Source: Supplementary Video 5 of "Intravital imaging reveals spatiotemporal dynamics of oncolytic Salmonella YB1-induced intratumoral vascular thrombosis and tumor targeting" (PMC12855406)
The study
The authors implant human MDA-MB-231 breast cancer cells with a nuclear tdTomato label under a dorsal skin-fold window chamber in nude mice, inject EGFP-labelled YB1 intravenously (5×10^7 cfu in the early-phase imaging), and use live microscopy to follow bacteria, tumor and vessels. YB1 carries the essential gene asd under a hypoxia-inducible promoter.

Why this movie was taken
It is the third example of tumor blood vessels that the authors class as "Shoulder Structure", their term for vessels with a rough, irregular lumen. One panel, green channel only; EGFP marks the bacteria, and the red tumor-cell channel is not shown. The printed clock runs from 0 to about 6 min 28 s; its zero relative to injection is not stated, though the text places such observations within the first 30 min. Scale bar 100 µm. Which part of the field is the "Shoulder Structure" is not marked in the first and last frames.

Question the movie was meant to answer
How do YB1 bacteria behave in tumor vessels of this shape, and does anything change in the vessels or their flow over these minutes?

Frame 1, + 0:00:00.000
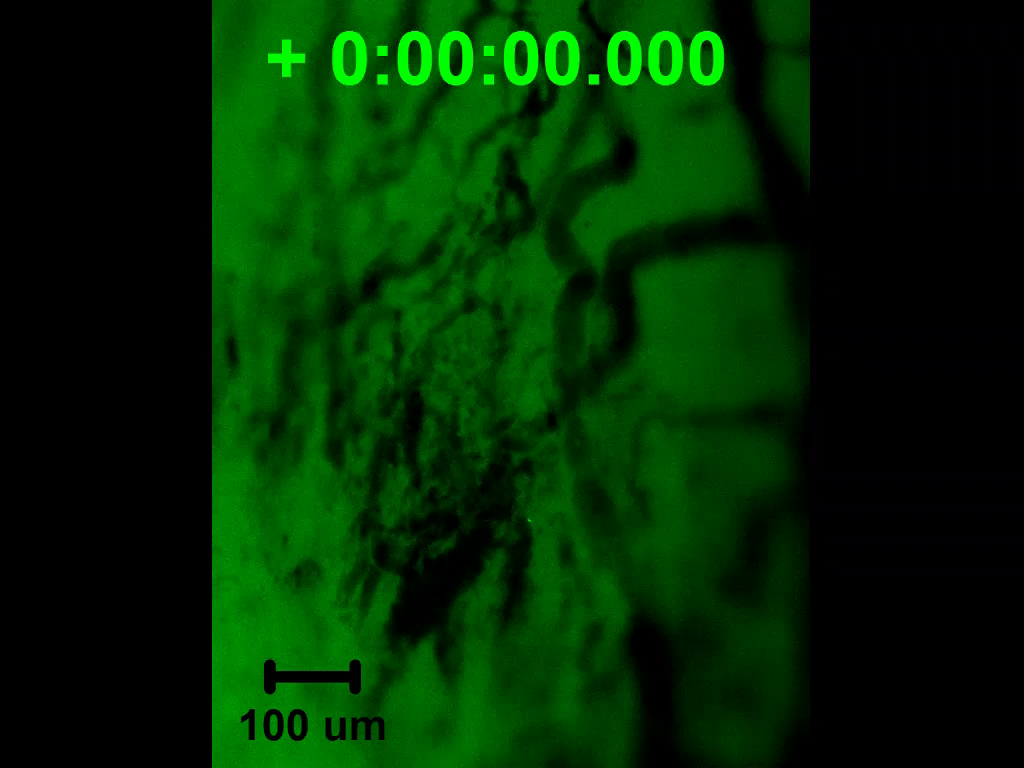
The tissue is a human breast tumor growing in mouse skin, fed by host vessels and by the disordered vessels the tumor induces. Red cells fill these vessels, and their hemoglobin absorbs the light, so perfused or blood-filled lumens stand out dark against tissue autofluorescence. Two vessel populations are present: on one side, smooth-walled trunks and a coiled vessel roughly 40 µm wide; beside them, a tangle of thin, uneven, broken-looking channels that converges on a dense dark patch, which could be packed vessels, pooled blood or a small hemorrhage. The tangle is the likelier site of the rough lumens, though that is my guess.

Normally blood runs from arterioles through capillaries to venules. In tumors generally, tortuous, leaky vessels make flow slow and intermittent, giving bacteria more chance to lodge. YB1 depends on hypoxia to express asd and keep building its cell wall, but minutes after injection the question is physical: does it pass through, stick, or disturb flow?

At clock zero, the blood columns in the larger vessels look continuous. One bright speck beside the dark patch may be a YB1 cell or small clump; no bacterial accumulation is evident. Fast-moving bacteria could blur into the background, and a single frame cannot show flow.

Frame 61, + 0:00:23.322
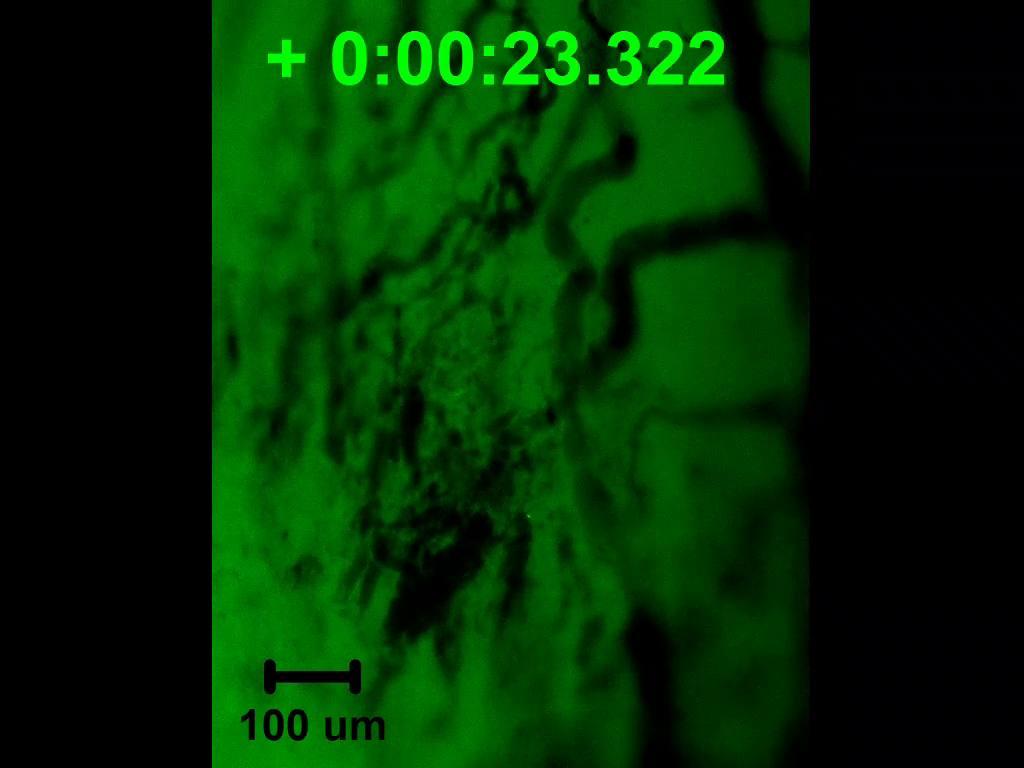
Red cells are being redistributed among the fine tumor channels while the large vessels keep their width. Beside the coiled vessel, the knot and the channel trailing from it begin as dark fragments separated by pale gaps, and from about 10 s to 23 s they join into a dark, continuous column; the straight vessel that meets the knot also darkens near 20 s. Over the same seconds a channel that curves down toward the dark patch does the opposite, losing red cells and turning pale. Opposite changes in neighboring channels are hard to explain by focus. The gaps were therefore probably stretches of plasma with few red cells, rather than breaks in the vessel, and a shift in feeding pressure or the easing of a partial plug could have rerouted the cells. In experimental tumors, red-cell flux often varies at least twofold within an hour [PMC2033835], though the change here is much faster.

The coil and trunks give no sign of constriction or dilation. The speck beside the dark patch holds its place throughout, which fits a lodged YB1 cell or clump, though fixed autofluorescent material would look the same. No bacterial build-up is evident.

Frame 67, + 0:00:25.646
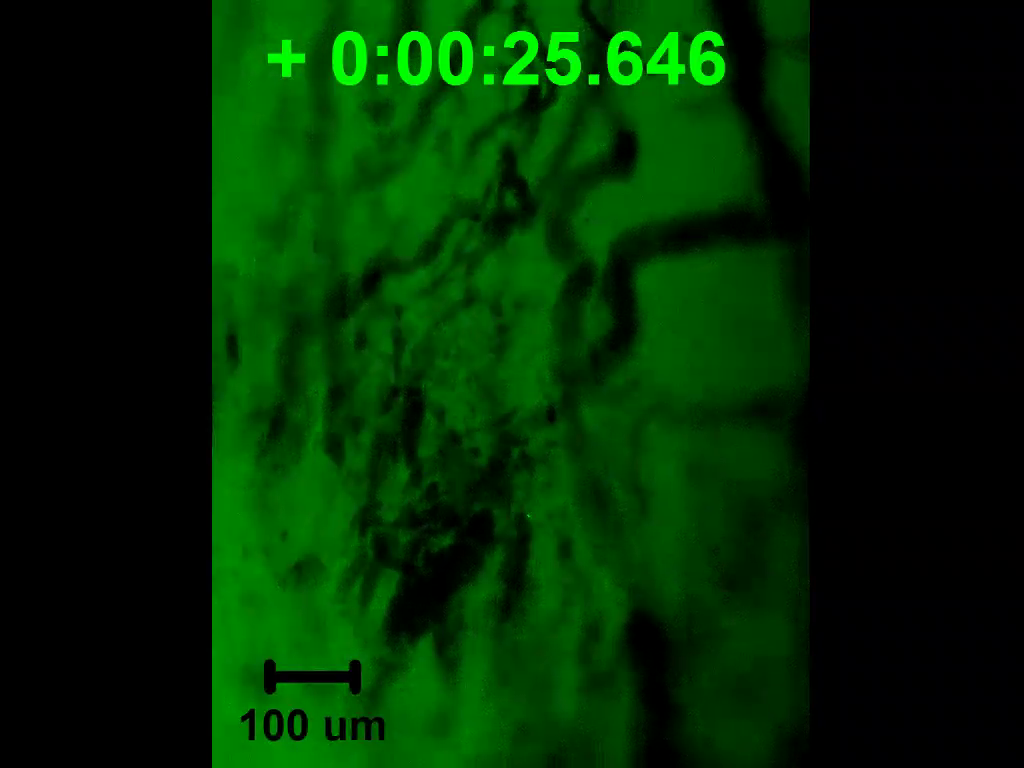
The vessels show no clear change in shape or filling over these 2.3 s. The trunks and coil keep their course and width, and the dark patch keeps its outline, so nothing here points to constriction, leakage or growing pooled blood. The whole tissue brightens for about a second and dims again, too uniformly to reflect blood content or bacterial EGFP.

The fine tumor channels soften together, which suggests tissue movement or focus, but the knot and its trailing channel stay as dark as they had become, so their refilling with red cells has held.

The speck beside the dark patch stays put, still consistent with a lodged YB1. A second speck, in the tangle above the patch, stands out only while the tissue is bright, so I would not call it arrest and release.

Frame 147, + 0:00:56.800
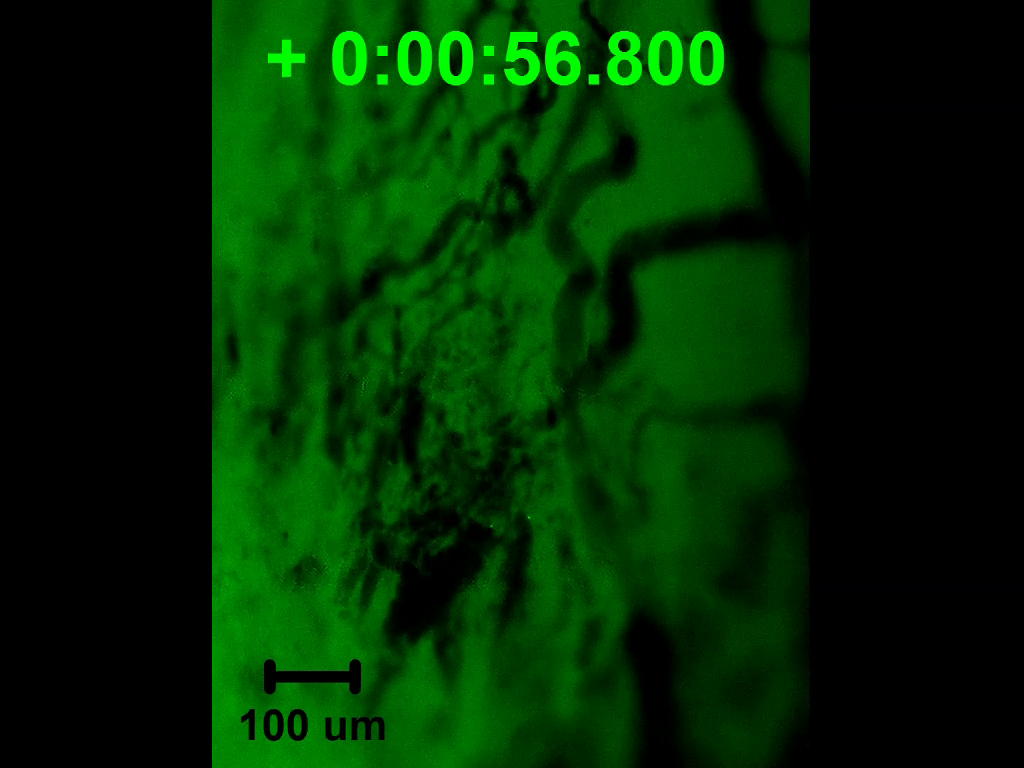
A bacterium-like signal arrives at the dark patch and slows almost to a stop. At 0:34 a speck flashes in the tangle roughly 95 µm above the patch, in the channel that lost its red cells around 0:10 to 0:20. About 1.5 s later a speck lies at the patch's upper edge; if it is the same one, it came down at some 60 µm/s. From there it can be followed from image to image: it drifts along the edge at up to about 5 µm/s, slows by 0:50, and settles about 45 µm from the first speck. This is probably a YB1 cell or small clump entering slow or nearly stagnant blood and being held there. The first speck remains fixed, so there are two candidates, not a build-up.

The knot and its trailing channel keep their red cells, and the fine channels around them look a little crisper, probably from focus. The trunks and coil keep their width, and the patch does not spread, giving no evidence of constriction or growing hemorrhage.

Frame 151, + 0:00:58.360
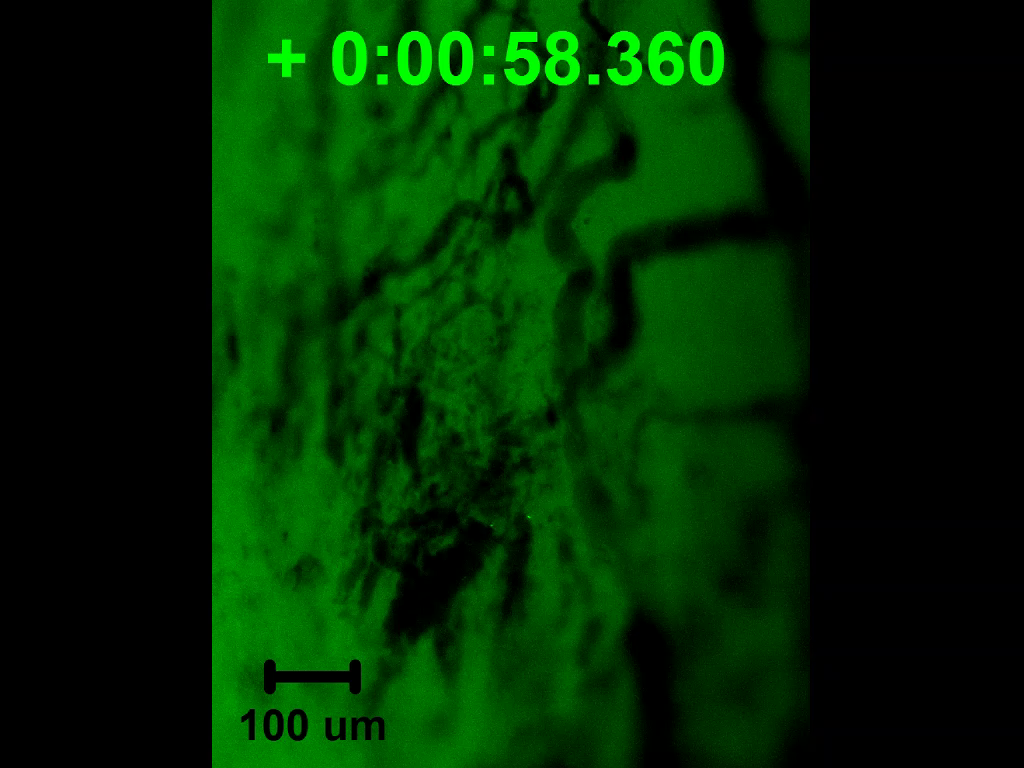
The vessels and both YB1 candidates stay as they were over these 1.6 s. The trunks and coil keep their course and width, and the dark patch keeps its outline, so there is no sign of constriction, dilation or spreading blood. Small differences in sharpness in the coil and the tangle fit slight tissue movement, perhaps breathing, rather than a change in filling.

The two specks at the upper edge of the dark patch hold their positions and spacing in every frame. Even sluggish capillary flow of about 100 µm/s would carry a free bacterium some 150 µm in this time, so neither is travelling with blood. They are probably YB1 cells or small clumps stuck to the wall or held where flow has nearly stopped, though fixed autofluorescent material remains possible. Stillness alone cannot separate adhesion from stagnant blood. No further bacteria clearly join them.

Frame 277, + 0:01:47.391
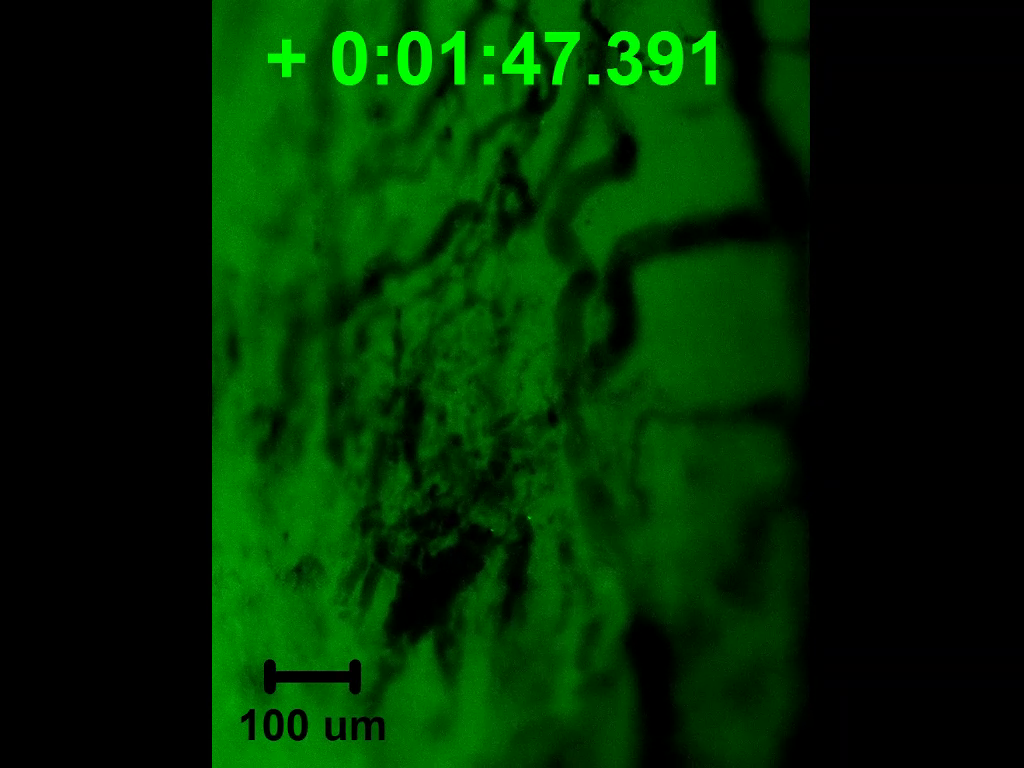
Blood at the upper tip of the dark patch thins over these 49 s, while the larger vessels keep their paths and widths. The tip's dark area shrinks by about a third, mostly between 1:05 and 1:35, although the patch as a whole changes little. The dark material is therefore at least partly movable blood in lumens or a loose pool, not only a fixed clot or tissue pigment. The knot and its trailing channel remain filled with red cells.

The YB1 candidate nearer the patch creeps about 5 µm in the direction in which the edge retreats, so it may be carried with slowly shifting blood rather than glued to a wall; it also becomes fainter, which could be depth or focus. The other candidate stays fixed. Holding for this long favors lodging for that one, whether by adhesion or in stagnant blood. YB1 is not visibly accumulating, though bacteria passing quickly between images would be missed.

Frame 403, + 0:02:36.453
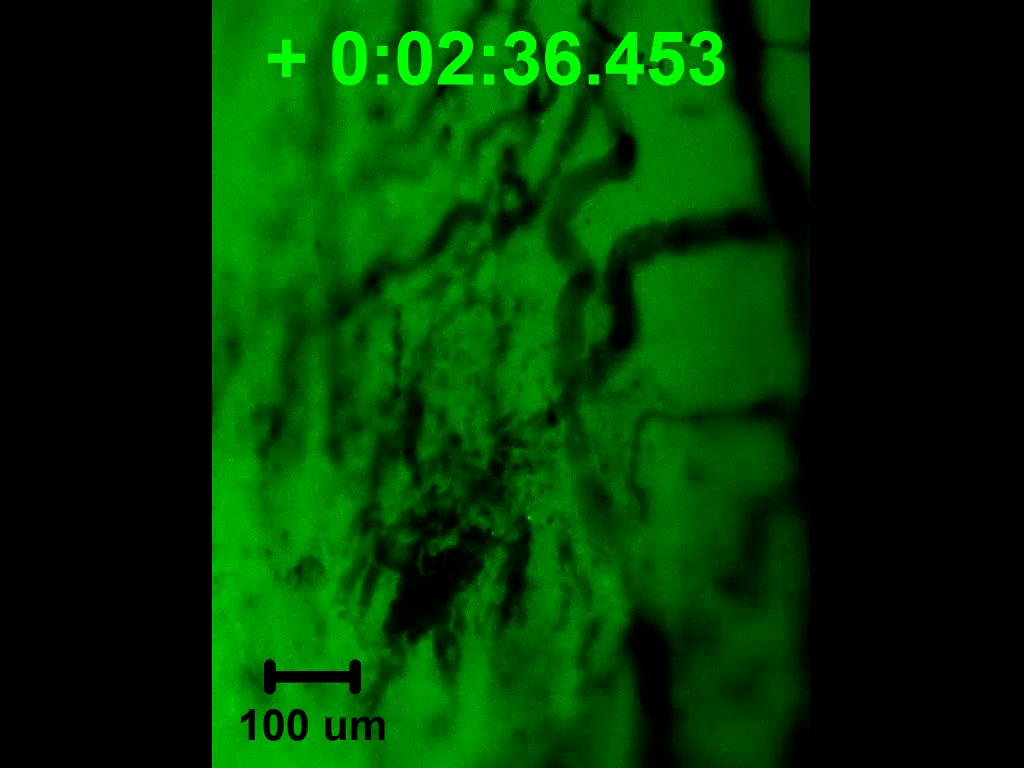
Blood is creeping through the smooth-walled trunk that bends down beside the coil. Density patterns in its column travel from the descending limb, round the bend, toward the outer limb at roughly 60 to 80 µm/s. That is slow for a vessel about 42 µm wide: in mouse skin-fold chambers without tumor, vessels of only about 8 µm averaged 110 to 120 µm/s [PMC5553939]. The column also becomes slightly paler near 2:02 and looks mottled from about 2:12, while its width holds. Red cells tend to clump at low shear, which could let plasma gaps show, but that is a guess, since the slow flow itself is not new in this interval.

The straight vessel between the knot and the coil's upper bend looks dark where it meets the knot, so red cells still reach it.

Both YB1 candidates at the upper edge of the dark patch keep their positions to within a few micrometers. A much fainter third speck becomes detectable at the patch's inner edge by about 2:05 and stays. No bacteria visibly gather in the mottled trunk, so nothing ties its change to local YB1 build-up.

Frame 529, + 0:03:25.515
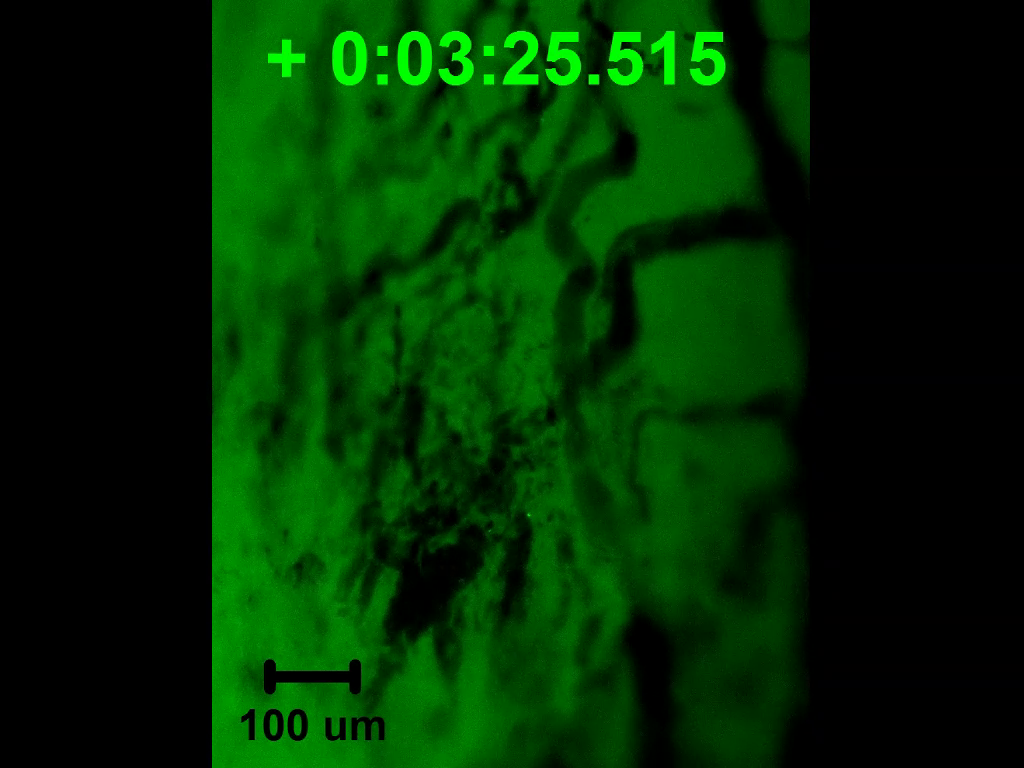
Red cells thin out abruptly in the smooth-walled trunk, and the change travels with the blood. The column is still dark at 2:53 to 3:00. Paler blood then enters the descending limb at about 3:01 to 3:03, reaches the bend near 3:04 and the outer limb by 3:05, crossing some 230 µm in about 4 s. That confirms slow flow from the descending limb outward. By 3:20 the limbs have largely darkened again, with pale streaks left at the bend at 3:25. A stretch of plasma-rich blood passing from upstream fits this. The trunk keeps its width, so the wall need not have constricted.

The coil changes too, in the opposite sense: it darkens from about 2:57 and pales again by 3:17. Red cells may be divided differently between the two vessels for these seconds. The straight vessel by the knot pales near 3:00.

Both YB1 candidates stay within about 4 µm, and the faint third speck persists. A new speck at the knot's lower edge at 3:25 could be an arriving bacterium, but one frame cannot show arrest. No bacterial plug is visible at the bend, so the cause may lie elsewhere in the network.

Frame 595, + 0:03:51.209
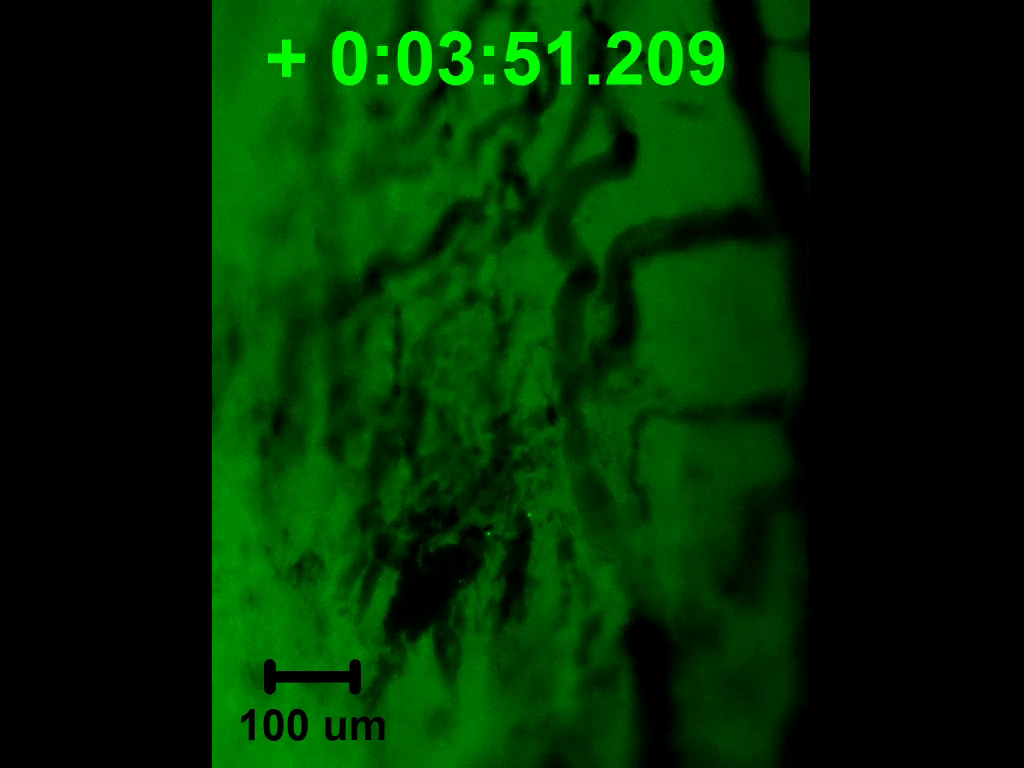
The smooth-walled trunk switches to carrying blood with fewer red cells, and this time it stays that way to the end of the interval. The column fluctuates at 3:30 to 3:34 and is fully dark at about 3:37 to 3:39. Pale blood then enters the descending limb near 3:40, passes the bend at 3:42 and reaches the outer limb by 3:43, again moving outward at about 60 µm/s. All three parts remain clearly paler for the next 8 s, with shifting streaks on top. A plasma-rich supply arriving from upstream explains a change that sweeps through in order; a clot at the bend, wall constriction or focus would not. The trunk keeps its width.

The coil does not pale with it; its lower limb darkens briefly between about 3:34 and 3:40, so red cells may be favoring that route.

The YB1 candidate nearer the patch brightens near 3:40 and shifts about 5 µm, while its neighbor stays fixed. The speck at the knot's edge is gone after 3:26, so it was not a lasting arrest. No bacterial clump marks the bend, leaving the upstream cause unknown.

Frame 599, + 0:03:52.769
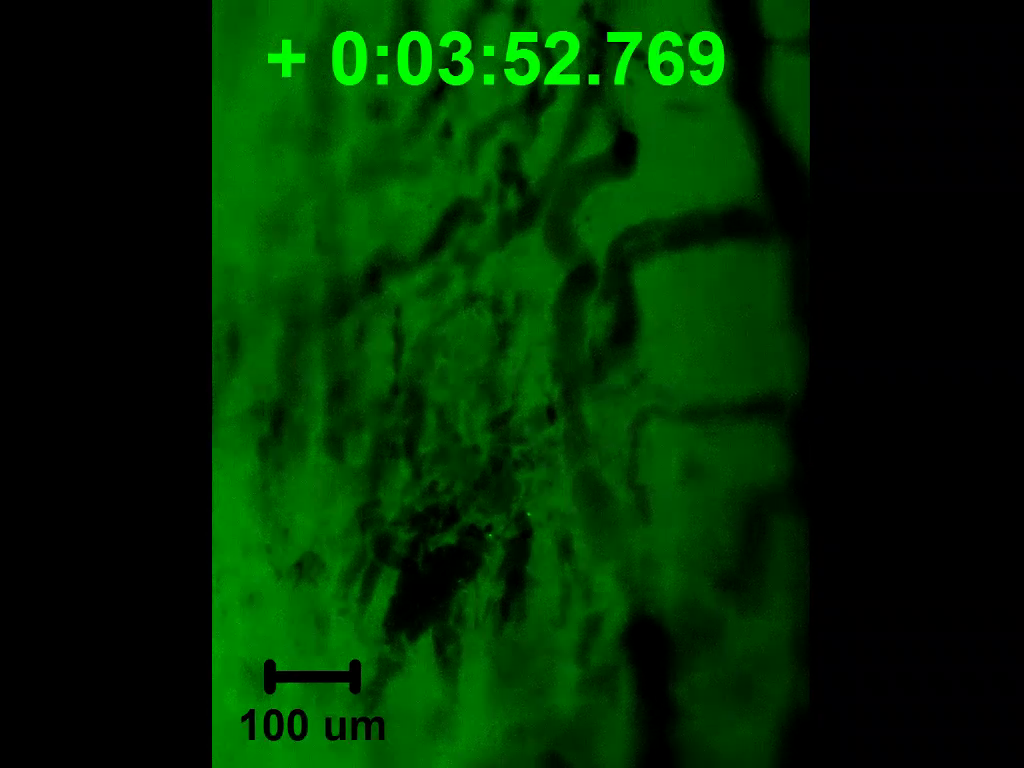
The smooth-walled trunk keeps its red-cell-poor column over these 1.6 s. Its streaks rearrange and look less sharp at 3:52.8, but the bend and both limbs are no darker than at 3:51, so red cells have not refilled it. Streaks that change between images fit blood still moving past, rather than a fixed clot. The trunk keeps its outer width, so the wall does not appear to be constricting. A brief, uniform brightening midway says nothing about EGFP.

The coil keeps its fuller, even blood column. The knot's trailing channel may be starting to pale where it leaves the knot, but the change is still small.

The fixed YB1 candidate stays at the upper edge of the dark patch, and the other moves only 2 to 3 µm, so both remain probably held. No bacteria visibly gather at the bend, so local plugging by YB1 still lacks support.

